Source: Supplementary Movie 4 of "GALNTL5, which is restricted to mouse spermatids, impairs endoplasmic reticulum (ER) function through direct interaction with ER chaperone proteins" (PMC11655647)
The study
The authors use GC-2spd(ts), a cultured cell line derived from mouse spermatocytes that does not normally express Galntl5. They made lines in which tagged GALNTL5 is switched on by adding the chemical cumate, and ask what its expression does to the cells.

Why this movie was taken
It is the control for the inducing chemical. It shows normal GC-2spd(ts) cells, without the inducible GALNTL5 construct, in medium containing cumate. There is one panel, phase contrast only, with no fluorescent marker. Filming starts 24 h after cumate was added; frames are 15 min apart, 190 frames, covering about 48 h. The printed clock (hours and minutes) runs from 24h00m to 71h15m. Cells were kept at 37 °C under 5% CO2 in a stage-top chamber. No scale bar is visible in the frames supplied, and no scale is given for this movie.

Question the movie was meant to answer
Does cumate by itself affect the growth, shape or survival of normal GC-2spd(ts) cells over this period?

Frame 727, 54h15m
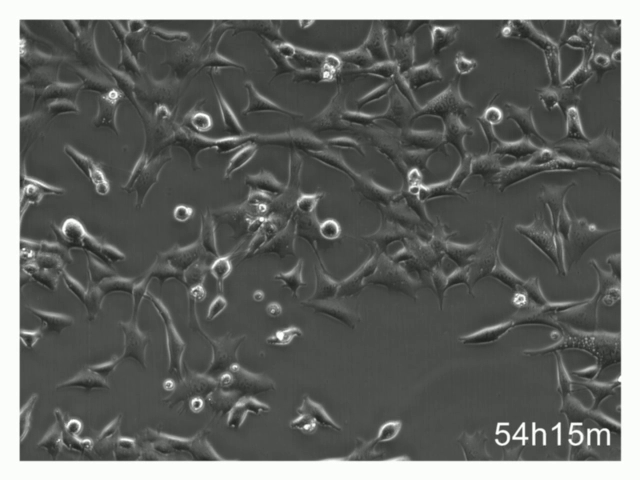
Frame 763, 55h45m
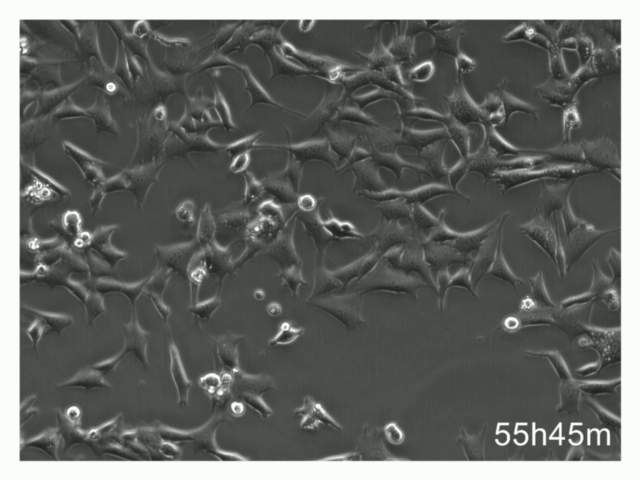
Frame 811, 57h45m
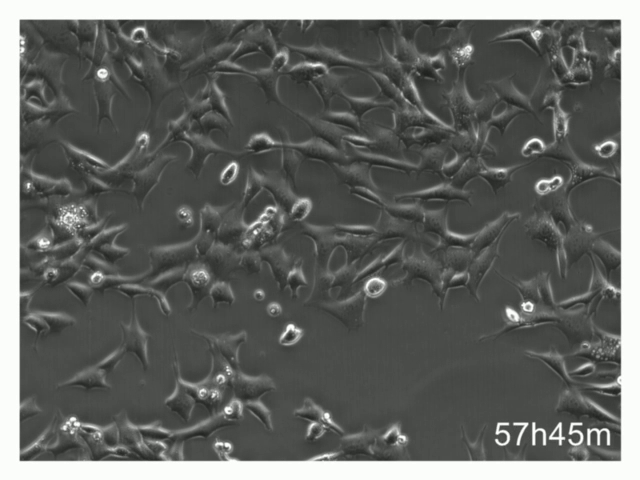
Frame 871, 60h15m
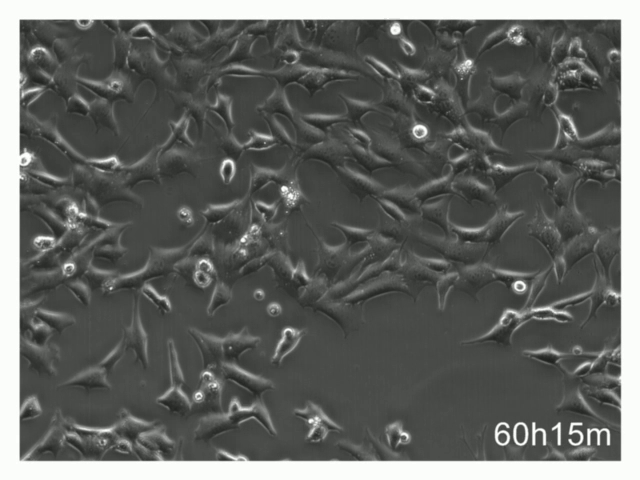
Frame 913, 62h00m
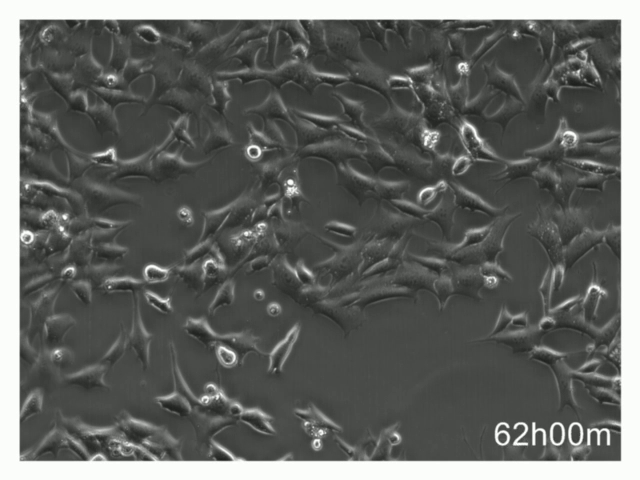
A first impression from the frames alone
A cell stays rounded and barely attached for about 7-8 h, then apparently still divides into two small viable daughters. Seen: a slim attached cell lies here at 54h15m, and an oval, phase-bright cell occupies the site at 55h00m. That oval stays in nearly the same place, shifting slowly, at 55h45m, 56h15m, 57h45m, 59h00m and 60h15m. It is a smooth sphere at 61h45m-62h00m, lobed at 63h00m and two small bright bodies at 63h45m; the notes record both flattening from 64h15m. Most rounded cells in this movie resolve within one to three hours. The notes treat this cell only from about 60h and do not connect it to the 55h cell. Inference: this may be a very long mitosis that finally ended in cleavage, or an interphase cell that lost spreading for hours and later entered mitosis in the unspread state, with the change from oval to sphere marking entry. Either would mean that long rounding does not doom these cells. It also weakens the rule in the early notes that six hours of rounding means death.

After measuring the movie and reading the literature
Cell lost its spread shape, later divided
One cultured mouse cell pulled in and stayed compact for about six hours, then rounded up and divided into two cells that spread out, so a long poorly spread period does not always mean that a cell is dying.

One cell in this control movie lost its spread shape, stayed compact for about six hours, and then divided. No DNA or cell-cycle marker was imaged, so the stages are inferred from shape.

The first reader's continuity question is settled: the oval at 55 h and the sphere at 62 h are the same cell. It was a slim attached spindle until 54.25 h, retracted by 54.5 h, and held its place as a bright-rimmed oval until 60.25 h, moving less than about 10 px between frames. At 60.5 h it became a smooth sphere, furrowed at about 62.25-62.75 h and gave two bridged bodies. A touching neighbour stays visible as a third object. Both bodies flattened by about 65 h; one is followed to the end, the other less certainly.

Interphase compaction followed by mitosis is the better reading, because two separate shape changes are seen. The evidence is not all one way. Among 16 measured rounding events the median round run was 0.75 h; this cell measured 1.25 h, about 1.75 h by eye, so its sphere phase is within range but long. It was also the smallest of the 16. An eight-hour mitosis is unlikely but not excluded.

Companion cells narrow the claim. One other cell was compact for about five hours, then cleaved, but only one product flattened. Another blebbed or cleaved unequally and its survivor re-spread; its round run of 4 h blurs the line between the two phases. A fourth died. So three of four compact cells with known outcome left a survivor, and one of four gave two spreading daughters. At least two more were still round when filming stopped. The cells were found by eye, and the automatic search missed the target, so this is not a rate. Six hours of compaction does not always mean death; nothing stronger follows.

In Movie 1, without cumate, a cell unspread for many hours re-spread without clear division. A 14-track sample of the GALNTL5-expressing movies gave no clear case.

The paper uses this movie only to say cumate does not affect proliferation. The biology is largely expected: SV40 large-T mouse lines cycle even in suspension (PMC3741384), adhesion falls hours before mitosis (PMC6122981), and interphase cells can round and re-spread (PMC10165398). That GC-2spd(ts) carries large T is background knowledge that a search did not confirm. What remains is one example in this line, and a caution against scoring compactness alone as death.

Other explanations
1. One mitosis of about 8 h (about 0.08). For: unbroken refractility, sphere time at the long end, and a companion cell with a 4 h round run. Against: tapered oval of changing length for 6 h, then a distinct sphere and cleavage.
2. Late-G2 loss of adhesion stretched to about 6 h (about 0.15, a sub-case of the main reading). For: adhesions come apart several hours before mitosis in cultured cells (PMC6122981). Against: by eye, about 16 of 18 clear cleavages here entered from spread or spindle-shaped cells. Not separable without a marker.
3. Oval and sphere are different cells (under 0.02): small steps, no crossing cell.
4. Final bodies are a neighbour plus one cell, or death blebs (about 0.05). For: a neighbour touches from 61.75 h. Against: the neighbour stays visible as a third object while the sphere furrows into two bridged bodies that both flatten.
5. Cumate effect: not tested, since there is no untreated movie of this line. Movie 1 (no cumate, different line) shows long-unspread survivors.

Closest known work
Nearest: PMC3741384 (opened, passages). SV40 large-T mouse lines with a suppressed G1 checkpoint pass through the cell cycle in suspension, and re-attachment lets cytokinesis finish. Same: losing spread shape need not stop the cycle. Differs: full suspension and blocked cytokinesis; here the cell stays on the dish and gives two flattening cells.
PMC6702736 (opened, passages): detached human fibroblasts with SV40 large T furrow but do not abscise, and most separate after re-adhesion; with Ras they divide.
PMC6122981 (opened, passages): adhesion complexes disassemble in G2, hours before mitosis; adhesion staining, not a 6 h loss of outline.
PMC10165398 (opened, passages): interphase cells round after partial de-adhesion and can re-spread; enzyme-induced, no later division followed.
PMC7619237 (opened, passages): interphase shape affects mitotic symmetry in endothelial cells.
PMC9406542: abstract only.
Left as new: a single unprompted example in this cell line.

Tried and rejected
Single long mitosis: judged unlikely, not excluded. Mistaken identity: rejected. First target segmentation returned nothing and was replaced. The automatic long-track search gave 31 tracks in this movie; viewing all of them showed one was the printed clock and many were small dying or dead bodies, and it missed both the target and (391,429). It therefore cannot give a denominator. Short-track median of 1.25 h mixed dying cells and was replaced by a check. Cell ending at (183,213) looked similar but died. Movie 1's long-unspread cell re-spread without clear division.

